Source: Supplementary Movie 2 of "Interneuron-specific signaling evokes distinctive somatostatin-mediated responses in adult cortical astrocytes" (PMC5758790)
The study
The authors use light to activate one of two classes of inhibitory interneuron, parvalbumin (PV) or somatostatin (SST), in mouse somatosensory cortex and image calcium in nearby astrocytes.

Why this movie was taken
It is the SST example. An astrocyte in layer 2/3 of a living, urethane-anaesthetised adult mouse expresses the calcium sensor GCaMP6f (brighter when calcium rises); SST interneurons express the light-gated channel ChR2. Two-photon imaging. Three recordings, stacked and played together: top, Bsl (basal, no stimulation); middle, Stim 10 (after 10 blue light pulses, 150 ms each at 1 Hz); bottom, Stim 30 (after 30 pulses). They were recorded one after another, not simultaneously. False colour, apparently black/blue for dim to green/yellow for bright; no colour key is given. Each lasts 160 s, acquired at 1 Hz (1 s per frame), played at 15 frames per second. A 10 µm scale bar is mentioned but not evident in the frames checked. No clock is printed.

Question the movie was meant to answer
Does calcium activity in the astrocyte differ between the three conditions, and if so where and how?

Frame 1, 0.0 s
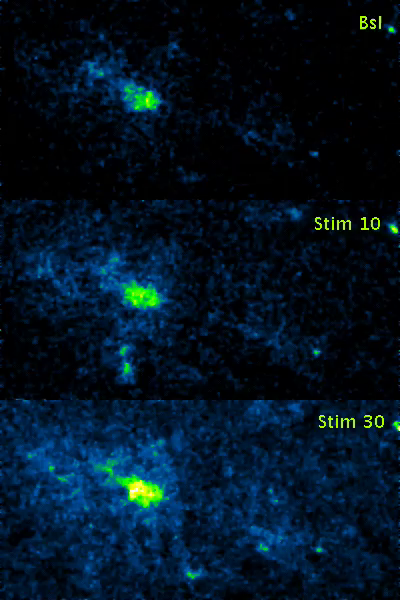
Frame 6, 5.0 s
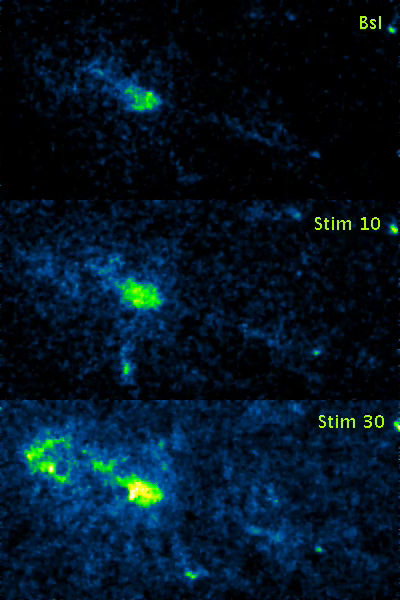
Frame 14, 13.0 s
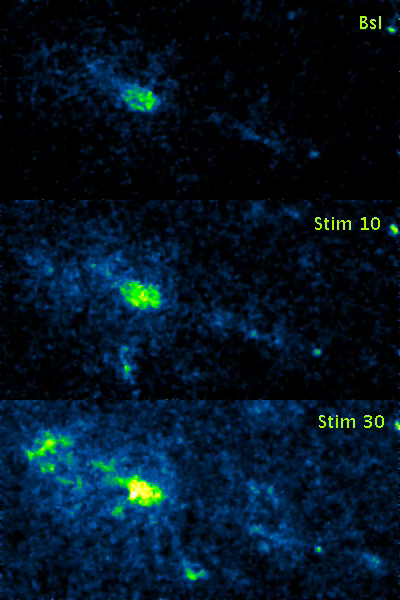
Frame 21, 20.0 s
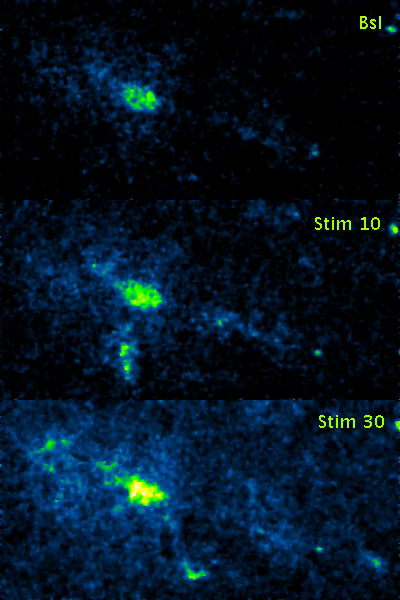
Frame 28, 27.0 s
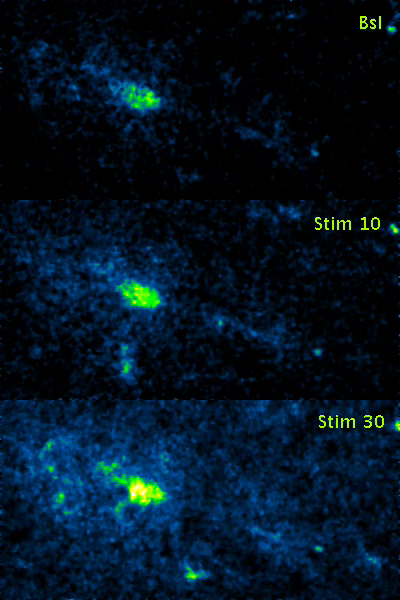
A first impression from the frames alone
Landmarks shift and differ in brightness between recordings, so the imaged plane or gain may have changed. Seen: the far punctum and the edge object hardly flicker, unlike the microdomains. Both sit slightly displaced in Stim 30 relative to Bsl, and the edge object looks brighter in Stim 10 and Stim 30 than at Bsl. The soma is also slightly displaced. Inference: a sideways shift makes a depth shift plausible, and a depth, power, gain or display change could add processes and background to Stim 30 with no SST effect. The notes flag a baseline offset but did not use these landmarks as internal references. If the objects are autofluorescent, they should not follow calcium.

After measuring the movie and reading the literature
Recordings differ in framing and background brightness
The three recordings of this one astrocyte were not framed or brightness-matched alike, so much of the brighter look after 30 pulses is a constant step between recordings; individual calcium flashes are real, but the movie alone cannot show how many are due to stimulation.

What cannot be tested comes first. Without raw files, settings or a z-stack, the movie cannot say whether depth, laser power, detector or display differed. What follows concerns one astrocyte in three recordings.

The first reader was right that the recordings are not matched. Both later recordings (2 of 2) are displaced from Bsl, Stim 30 by 6.8 px, while whole-image drift inside each recording (3 of 3) is below half a pixel. Shifts between recordings also occur in both companion movies, so they are ordinary.

Brightness is unmatched too. Background grey level is 1, 8 and 28, present from the start and nearly flat for 160 s. At the same grey level Stim 30 has half the noise variance of Bsl (62 vs 134); in the one usable control, Movie 1, levels agree within 5%. An added offset is the simplest reading, though different averaging or detector gain could contribute. The one punctum doubles from Bsl to Stim 10, even after equal clipping, then stays flat. That suggests a focus or excitation change before Stim 10, but the punctum fluctuates by 13-17% and is not a proven calcium-free marker; comparable spots in Movie 1 also drift. The edge object is saturated and cropped, so its claimed brightening is untestable.

Is the extra Stim 30 structure a new depth? Structural agreement with Bsl is lower than in Movie 1 (0.72 against 0.89), so a plane change is plausible. Yet the one process I tested turns off in Stim 10 and on in Stim 30 while the punctum hardly moves. Its switching is real signal. Its absence in Bsl remains unexplained.

Whether activity rises in this cell is undecided by the movie. After equal clipping, Stim 10 does not exceed Bsl. Stim 30 spends more time in large events (0.74-0.88% vs 0.35%), but in only 20-26 of 48 tiles, partly through three sites, and with overlap with thirds of Bsl itself (0.13-0.80%). Event counts do not show a consistent rise and low-threshold scores can reverse it.

The paper's conclusion rests elsewhere: dF/F events in 20 astrocytes from 8 mice and a no-stimulation series. I tested neither. Focus-induced false signals are known (PMC7318612). This is a caution about judging this movie by eye, not a biological finding.

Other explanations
1) Offset in display or black level only, no depth or excitation change (about 12%). For: flat step, lower noise at equal level. Against: punctum doubles even after clip-matching.
2) Depth change producing most of the apparent Stim 30 activity (about 8%). For: lower structural agreement, lateral shift, slightly narrower punctum. Against: transients in a stable recording. The narrowing may simply reflect more jitter and lower signal in Bsl.
3) Gain or laser power alone (about 5%). For: punctum and soma brighter in Stim 10; registered images scale up. Against: punctum flat from Stim 10 to Stim 30 while background more than triples.
4) Sustained diffuse calcium rise in astrocyte and neuropil (about 10%). For: soma brighter in both stimulated recordings, and the punctum doubles. Against: no decay in 160 s and no matching rise in noise.
The punctum being stable autofluorescence is unproven: it fluctuates 13-17%, and three Movie 1 spots changed by -28%, -15% and +61% from Bsl to Stim 30 though their background median matched.

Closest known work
Nearest: PMC7318612 (opened): axial shifts of several microns falsely brighten or dim GCaMP6f boutons in single-plane two-photon imaging; corrected with an anatomical reference stack. Same kind of problem. Differs: neurons in behaving mice, movement within a recording. Left as new: only that this particular published example movie has unmatched framing and brightness; no new principle.
PMC8032960 (opened): F0 and threshold choice changes event counts, including for astrocytes; slices, method comparison.
PMC9102536 (opened): later SST-astrocyte slice study with the same event procedure; says sequences were aligned.
PMC5758790 (source, opened): mentions drift within traces only.
Other motion-correction and lipofuscin hits: openings seen in search results only.

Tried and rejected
Withdrawn from my first draft: 'Stim 30 survives matching, spending twice as long in large events.' With Bsl-like clipping, time in large events is 0.35% (Bsl), 0.17-0.30% (Stim 10), 0.74-0.88% (Stim 30), and bootstrap intervals for Stim 30 minus Bsl exclude zero; but Stim 30 is higher in only 20-26 of 48 tiles, falls to 0.50-0.65% without three hot sites I chose by eye, and thirds of Bsl alone range 0.13-0.80% against 0.44-1.35% in Stim 30 at gain 0.75. Other scores disagree: unmatched counts are lower in both stimulated recordings (525, 264, 279), and clip-matched Stim 30 counts are 545/471/418, at or below Bsl for gains below 1; at the lowest threshold matched Stim 30 falls below Bsl for gains of 0.6 or less. Punctum-normalised peaks above 0.2 and 0.3 are fewer in Stim 30 (550 vs 615; 321 vs 347), above 0.5 and 0.8 more (144 vs 121; 63 vs 38).
Also rejected: edge object and soma as intensity references (saturated); a single gain factor; noise slopes (vary in Movie 1 too); the first noise estimate (integer-quantised, redone).

